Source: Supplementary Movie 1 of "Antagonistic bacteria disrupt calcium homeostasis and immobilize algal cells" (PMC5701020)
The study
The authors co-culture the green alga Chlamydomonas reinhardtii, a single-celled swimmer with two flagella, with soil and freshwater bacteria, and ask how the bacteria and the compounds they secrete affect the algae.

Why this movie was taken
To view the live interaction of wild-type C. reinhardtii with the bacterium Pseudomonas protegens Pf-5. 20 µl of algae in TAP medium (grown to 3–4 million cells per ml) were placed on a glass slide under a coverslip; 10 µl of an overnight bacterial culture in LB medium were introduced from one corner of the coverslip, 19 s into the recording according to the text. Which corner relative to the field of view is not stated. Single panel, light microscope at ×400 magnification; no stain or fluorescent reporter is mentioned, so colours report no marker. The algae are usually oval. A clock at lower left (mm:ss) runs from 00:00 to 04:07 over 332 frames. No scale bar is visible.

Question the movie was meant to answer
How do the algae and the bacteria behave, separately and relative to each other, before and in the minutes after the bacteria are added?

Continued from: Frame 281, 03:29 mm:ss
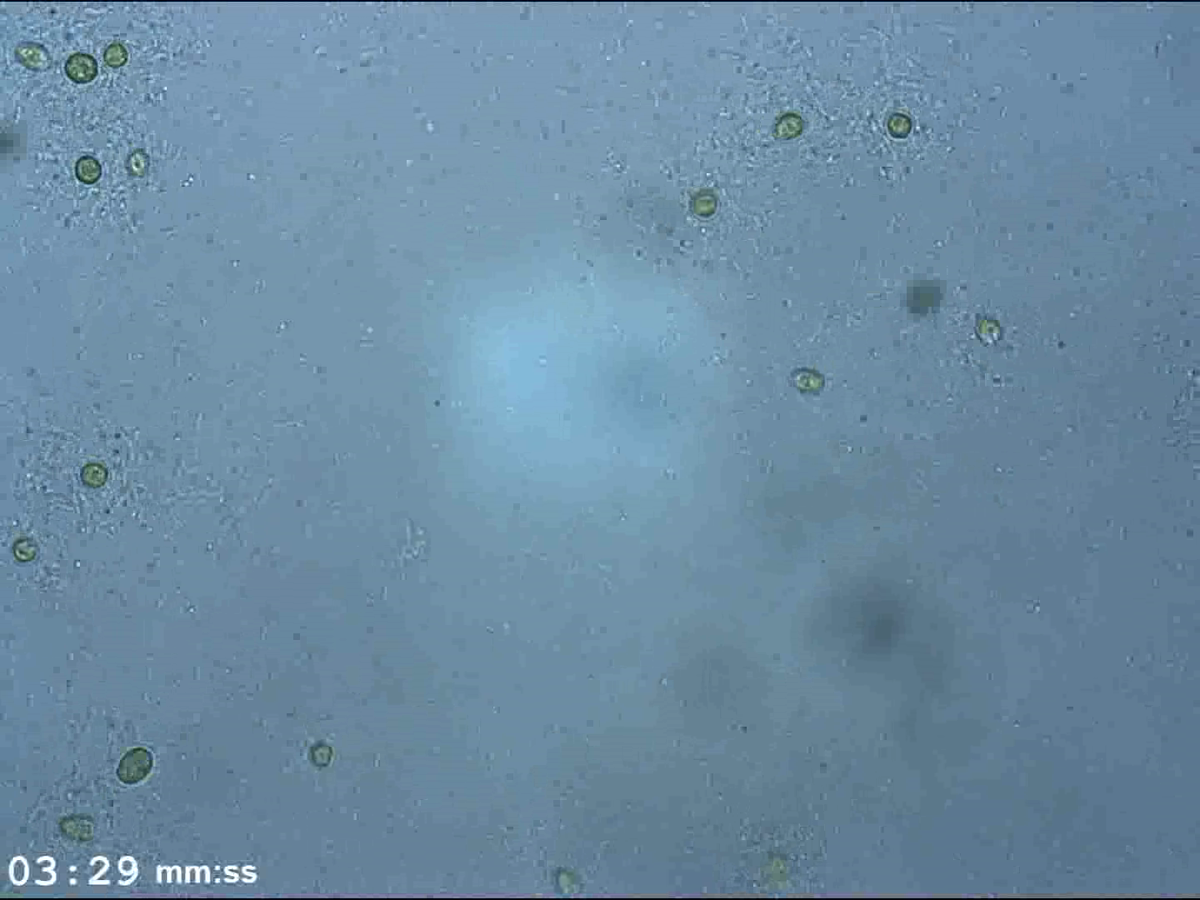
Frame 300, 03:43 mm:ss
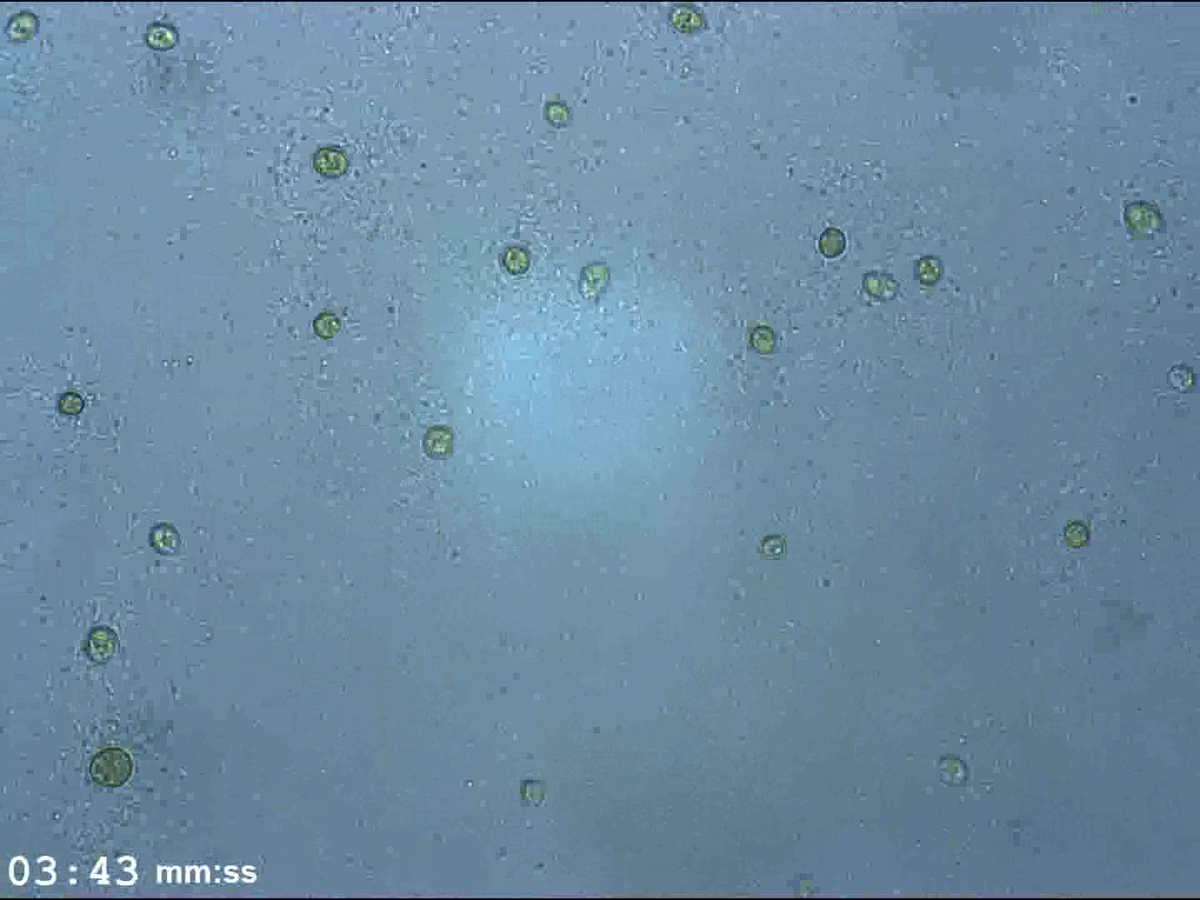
*Pseudomonas protegens* crowds some stopped algae and ignores others well beyond the group followed so far. The field moves by 03:33: the upper pair and their lower neighbours shift together with nearly unchanged spacing, so this is not renewed swimming. The next two areas show the same patchiness. At 03:36 to 03:39 one alga left of centre holds a loose cloud, while others close by have little. At 03:43 rods crowd an upper-left alga and the large lower-left one, but not several neighbours. Algae probably differ in how much attractant they release, or in how long they have been still.

The algae sharply in focus barely travel during the steady 03:36 to 03:39 stretch, though one oval cell turns, so arrest is widespread here. Blurred algae change place within 2 to 3 s at other depths, by current or swimming.

Many algae at 03:43 look circular, including the large one. These are newly viewed cells, so end-on orientation remains as possible as rounding.

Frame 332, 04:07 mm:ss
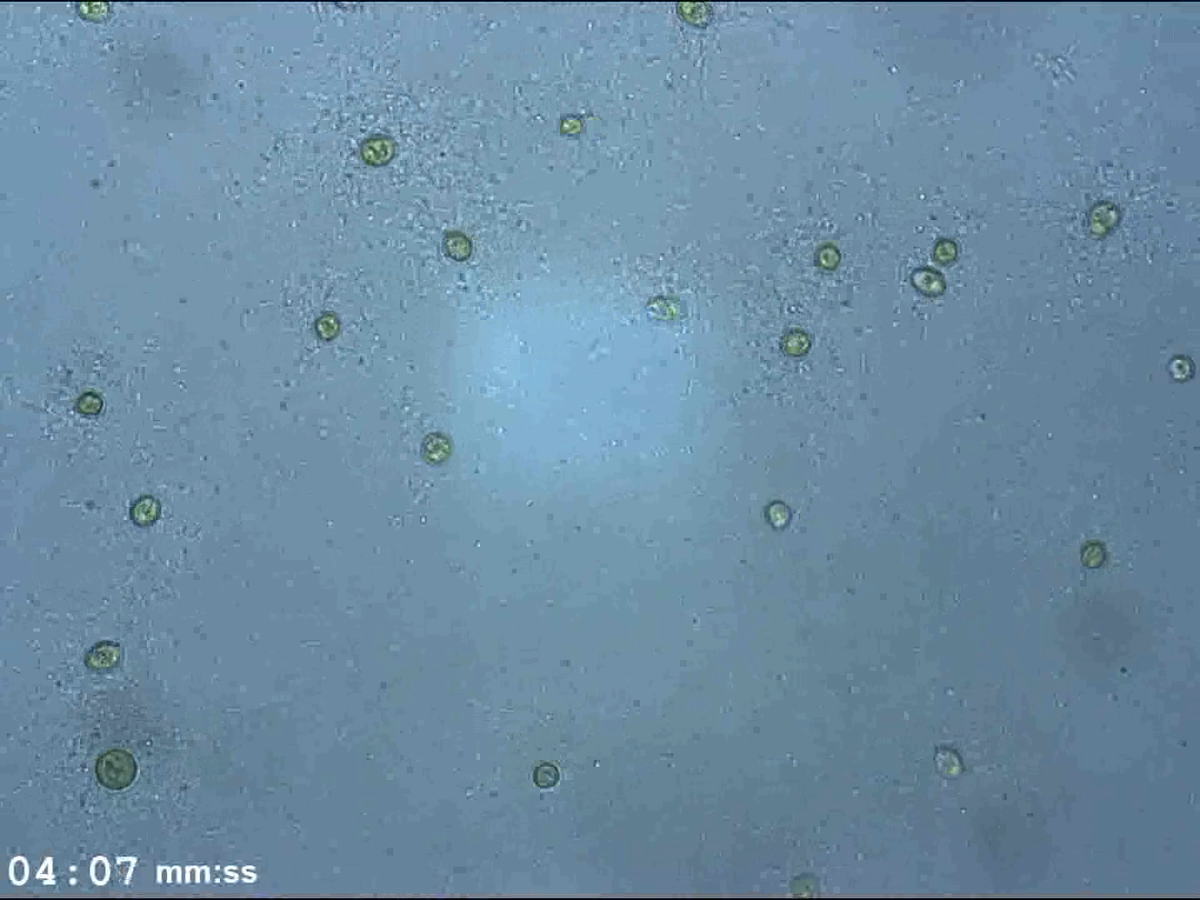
*Pseudomonas protegens* keeps crowding algae that have lost sustained propulsion. Over these 24 s the cloud around the upper-left alga becomes somewhat denser, but the crowds around most other algae, including the large lower-left one, hold about steady. Several algae lower down still have almost none. Uneven attractant release or local bacterial supply could explain this.

Nearly every in-focus alga can be followed for 24 s. Some hardly shift, but two neighbours above centre separate by about four cell widths, and others creep in different directions. A shared current cannot explain this, and it is far more than Brownian motion would give a cell this size; residual flagellar beating or stirring by rods may contribute. Only a few blurred algae come and go, so free swimming is now rare in this view, though LB and flow shock remain uncontrolled.

Several outlines alternate between oval and round as cells turn. The large alga stays circular throughout, so it may truly be spherical, but its earlier shape is unknown. No alga visibly bursts, which fits other work in which the lytic toxin of this bacterium acts only over hours (PMC10974524).

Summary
*Chlamydomonas reinhardtii* swims by beating two flagella, which this movie does not resolve. From 0 to 18 s most algae swam independently; about six stayed put throughout. At 19 s the added drop swept free cells along a shared axis (21–24 s), masking propulsion. *Pseudomonas protegens* rods were resolved by 26 s, evenly dispersed. Some algae then drifted passively while others still swam. From about 57 s several algae in a newly focused plane had stopped travelling, and after moves of the field many more had by 01:08–01:21, longer than the roughly 8 s that some had paused before addition. Rods crowded individual algae as soon as focus reached them at 01:33–01:38, and kept gathering around others to 02:57. These clouds stayed loose and patchy to 04:07. A few stopped algae swam off again (02:01–02:05, 03:20), but by the end free swimming looked rare. Bacterial chemotaxis toward algal products probably builds the clouds. Other work shows that orfamide A, secreted by this bacterium, raises algal calcium and causes flagellar loss within about a minute (PMC11009677, PMC10974524), but neither can be seen here.

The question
The movie answers the question partly. Before addition, the algae swim freely and no bacterial crowd surrounds them (0–18 s). Bacteria without algae were not filmed; after arrival they were dispersed whenever in focus (26 s to 01:14). Afterwards, arrest of many algae (57 s–01:05, 01:08–01:21, 01:23–03:29, 03:43–04:07) and bacterial crowding around some (01:33–04:07) are clear. Arrest was visible while in-focus rods were still dispersed, so dense swarms are probably not required, although different fields were viewed. The cause is not shown: this movie has no LB-only or flow control, and the focal plane may favour settled cells. In companion movies from the study, algae given orfamide A hold their places apart from slow drift, while algae given methanol keep swimming, so orfamide A is a plausible cause. Rounding is unproven because turning cells alternate between oval and circular outlines.

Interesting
First, neighbouring algae attract very unequal crowds (01:55, 02:26, 04:07). They may differ in leakage, oxygen release or time since stopping. I am confident of the patchiness, not the cause. Test it with a viability or membrane-leak dye and labelled bacteria, in light and dark, using chemotaxis-deficient mutants.

Second, the clouds form without obvious attachment and differ in history: one thickens from 01:38 to 02:57, while another keeps about the same density to 03:29 with its alga often off-centre. I am fairly confident of loose association, less so of what sets cloud size, since rods could leave focus. Test it by tracking fluorescent rods in three dimensions.

Third, arrest is incomplete. Some stopped algae jerk in place, and three, two of them ringed by rods, left at several cell lengths per second (02:01–02:05, 03:20) while neighbours stayed still. They may have kept their flagella, met less toxin or freed themselves from the glass. I am confident that they left, unsure why. Test it with high-speed flagellar imaging, a flagella-less mutant, and secretions without bacteria.

